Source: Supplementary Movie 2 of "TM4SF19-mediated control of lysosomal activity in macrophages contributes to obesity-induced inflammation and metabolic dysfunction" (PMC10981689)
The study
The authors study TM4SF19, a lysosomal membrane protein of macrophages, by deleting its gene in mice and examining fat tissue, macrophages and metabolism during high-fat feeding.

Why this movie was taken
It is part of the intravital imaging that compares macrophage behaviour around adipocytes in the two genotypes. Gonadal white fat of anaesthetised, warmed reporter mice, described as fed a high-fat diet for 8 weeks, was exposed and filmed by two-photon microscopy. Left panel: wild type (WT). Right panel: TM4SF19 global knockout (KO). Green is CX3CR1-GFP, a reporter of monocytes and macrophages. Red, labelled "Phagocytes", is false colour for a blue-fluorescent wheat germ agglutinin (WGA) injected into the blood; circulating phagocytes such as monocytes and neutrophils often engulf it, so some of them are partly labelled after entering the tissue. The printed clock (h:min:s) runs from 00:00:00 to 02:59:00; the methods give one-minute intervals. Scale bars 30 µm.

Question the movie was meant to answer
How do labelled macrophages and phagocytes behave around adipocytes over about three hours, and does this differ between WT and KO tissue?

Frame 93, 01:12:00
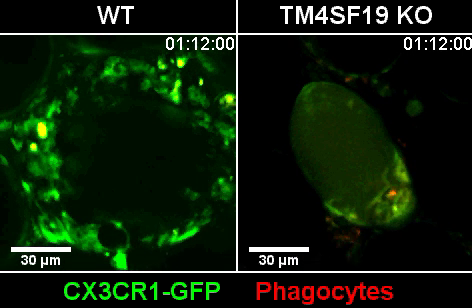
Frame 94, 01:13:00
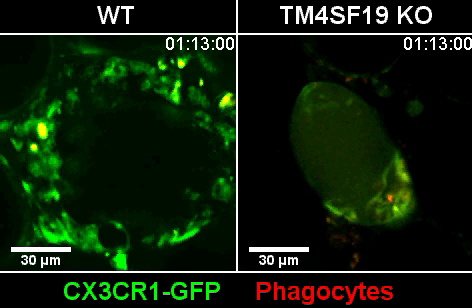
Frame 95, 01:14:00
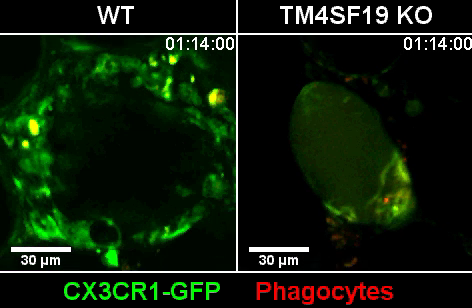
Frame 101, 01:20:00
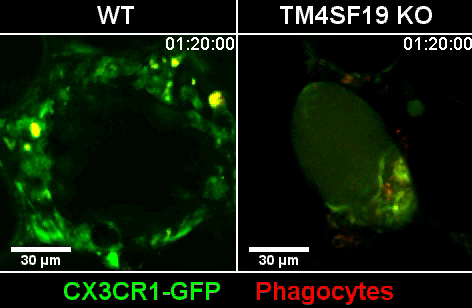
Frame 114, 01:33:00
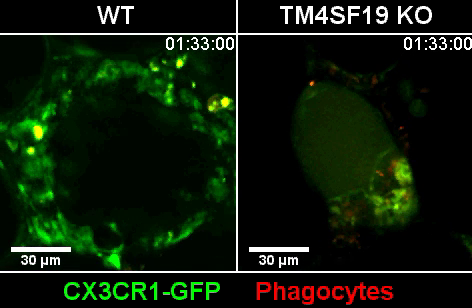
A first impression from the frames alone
Cells seem to replace the glowing content inside an outline that stays put. Frames: as the GFP border moves into the even interior, the gaps between GFP and WGA signals behind it are nearly black instead of glowing (clear from 01:43 on), and the body's outer contour changes little. Known: two-photon imaging samples a thin section. Inference: within this plane the glowing content has been displaced, consumed or replaced. Simple crawling over a lipid body that was still in the plane should leave its glow between the cells. The preserved contour raises the idea that phagocytes work inside a persisting adipocyte basement membrane, as if filling a sleeve. The main alternative is a tilting or drifting section that leaves the lipid and enters a cell layer.

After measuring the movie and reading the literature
Immune cells fill one end of a fat cell
In one knockout fat-tissue recording, immune cells replaced about a third of the even glow of a fat-cell-like body in the imaged plane within about 80 minutes while its outline barely changed, an event the authors already show and call phagocytosis.

The tests that would decide this claim cannot be run: the files hold no depth series, lipid dye or basement-membrane label. Everything below concerns one body in one knockout field.

An oval body about 85 by 49 µm glows evenly, and one end becomes packed with GFP and WGA-labelled cells. The claim has three parts: the glow is replaced, the outline stays, and the gaps left behind are nearly black.

Replacement in the imaged plane is seen. Even-glow area fell from 2468 to 1678 µm2 between frames 61 and 143, while the cell zone grew from 434 to 1294 µm2. The border advanced 28 µm between clock 42 and 170 minutes, but about 7.5 µm of that fell around the frame-123 stage step; between steps it moved 0.16-0.19 µm/min.

The outline is stable for much of that time. Aligned to frame 93, overlap is 0.95-0.98 over frames 61-137, then falls to 0.89 at the end, as the glowing half widens.

The gaps are not nearly black. Their darkest pixels keep about half the glow or more, and none fall below a quarter. Simulated empty gaps would be much darker. Green minima do fall below three quarters of the glow in 33-53% of the zone, against 1% beforehand; the red channel does not give a clean confirmation. Late on, the floor rises as the glow fades, so part of it is probably dim cell signal. Reduced glow is supported; emptying is not.

Drift is the main rival, at about 25%. Stage or focus steps occur at frames 55-56, 61, 123 and 193, neighbouring cells change appearance, and the front jumps at two of these steps. Against it, the leading rim is sharp in three of eight measured frames and the front advances between steps. A fixed outline alone cannot exclude a shift of several micrometres in depth.

The basement-membrane sleeve is untested. The boundary could be held by an envelope, by surrounding tissue or by the cells. The glow itself is unidentified, and consumption cannot be told from displacement.

The source paper already presents this event: Fig. 5J draws the 'phagocytized area' and front on this body, and the text calls it vigorous phagocytosis. Only the fixed outline is left unsaid. Earlier work describes digestion from outside and slow fragmentation of large droplets. Movie 1 offers no repeat. The complete z-stacks mentioned in the Methods would settle it.

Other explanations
1. Section drifting or tilting from the body into a cell layer: about 25% as main cause, very likely a contributor late. For: stage/focus steps at 55-56, 61, 123, 193; upper-right neighbour's correlation with frame 75 falls 0.98 (frame 93) to 0.44 (120) and the bright-cell region 0.98 (80) to 0.62 (198); front drops 7.5 µm across 123 and 10 µm near 193; late widening. Against: sharp rim in 3 of 8 frames, outline nearly constant to 137, continued advance between steps. My geometry: an 8-µm shift off the equator of a 24-µm half-width body narrows it only about 6%, so a fixed outline does not exclude drift.

2. Cells over or under glow that is still there: about 10% as sole cause. For: floor matches or exceeds the half-glow simulation; slice or projection not stated in passages read. Against: green minima below 0.75 of glow in 33-53% of the zone against 1% before; late floor rises as glow falls.

3. Content pushed into the other half rather than consumed (a version of the best reading, not separable). For: late widening. Against: it comes mostly after the replacement, and plane change explains it equally.

4. Bleaching or gain: lowers the whole glow (40 to 22) but does not make a moving border.

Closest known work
Nearest: PMC10981689 (source, opened): same body, same front, same phagocytosis reading. Left as new: only the fixed outline and its numbers, in 1 body.
PMC8179930 (opened): ex vivo live imaging; 25-50 µm droplets sometimes fragmented over days, most larger ones surrounded with no size decrease over 100 h. Same: oversized lipid remnants. Differs: far slower, no filling front in passages read.
PMC4878183 (opened): macrophages digest dead adipocytes in extracellular acidic compartments and take up pieces. Differs: no live in vivo front or preserved outline in passages read.
PMC8603524 (opened): review of multinucleated macrophages taking up large lipid remnants.
PMC5108340 (opened): culture lipid-clearance half-life 4.9 h in controls; no geometry.
PMC12848297 (opened, a check, only references returned). PMC12775877 (opened, a check, no imaging of this kind returned). PMC4669775 (abstract only): macrophages bite adipocytes.
PMC8197762 (opened): clearance of necrotic muscle fibres; passages read do not show cells inside a retained basal lamina.

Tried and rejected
Local-smoothness segmentation failed at frames 175 and 185, so late cell-zone areas are not used. Green-threshold front detection was unstable (114, 137), so a texture threshold was used. WT threshold lumen area followed gain. Red minima are not usable as a clean test: high before-event fraction and late clipping. 'Nearly black gaps' was rejected by direct values and by the lateral-blur simulation, which omits axial blur or projection. My first draft said the front keeps its pace across frame 123; a check shows a 7.5-µm drop there, so that argument against drift is withdrawn.

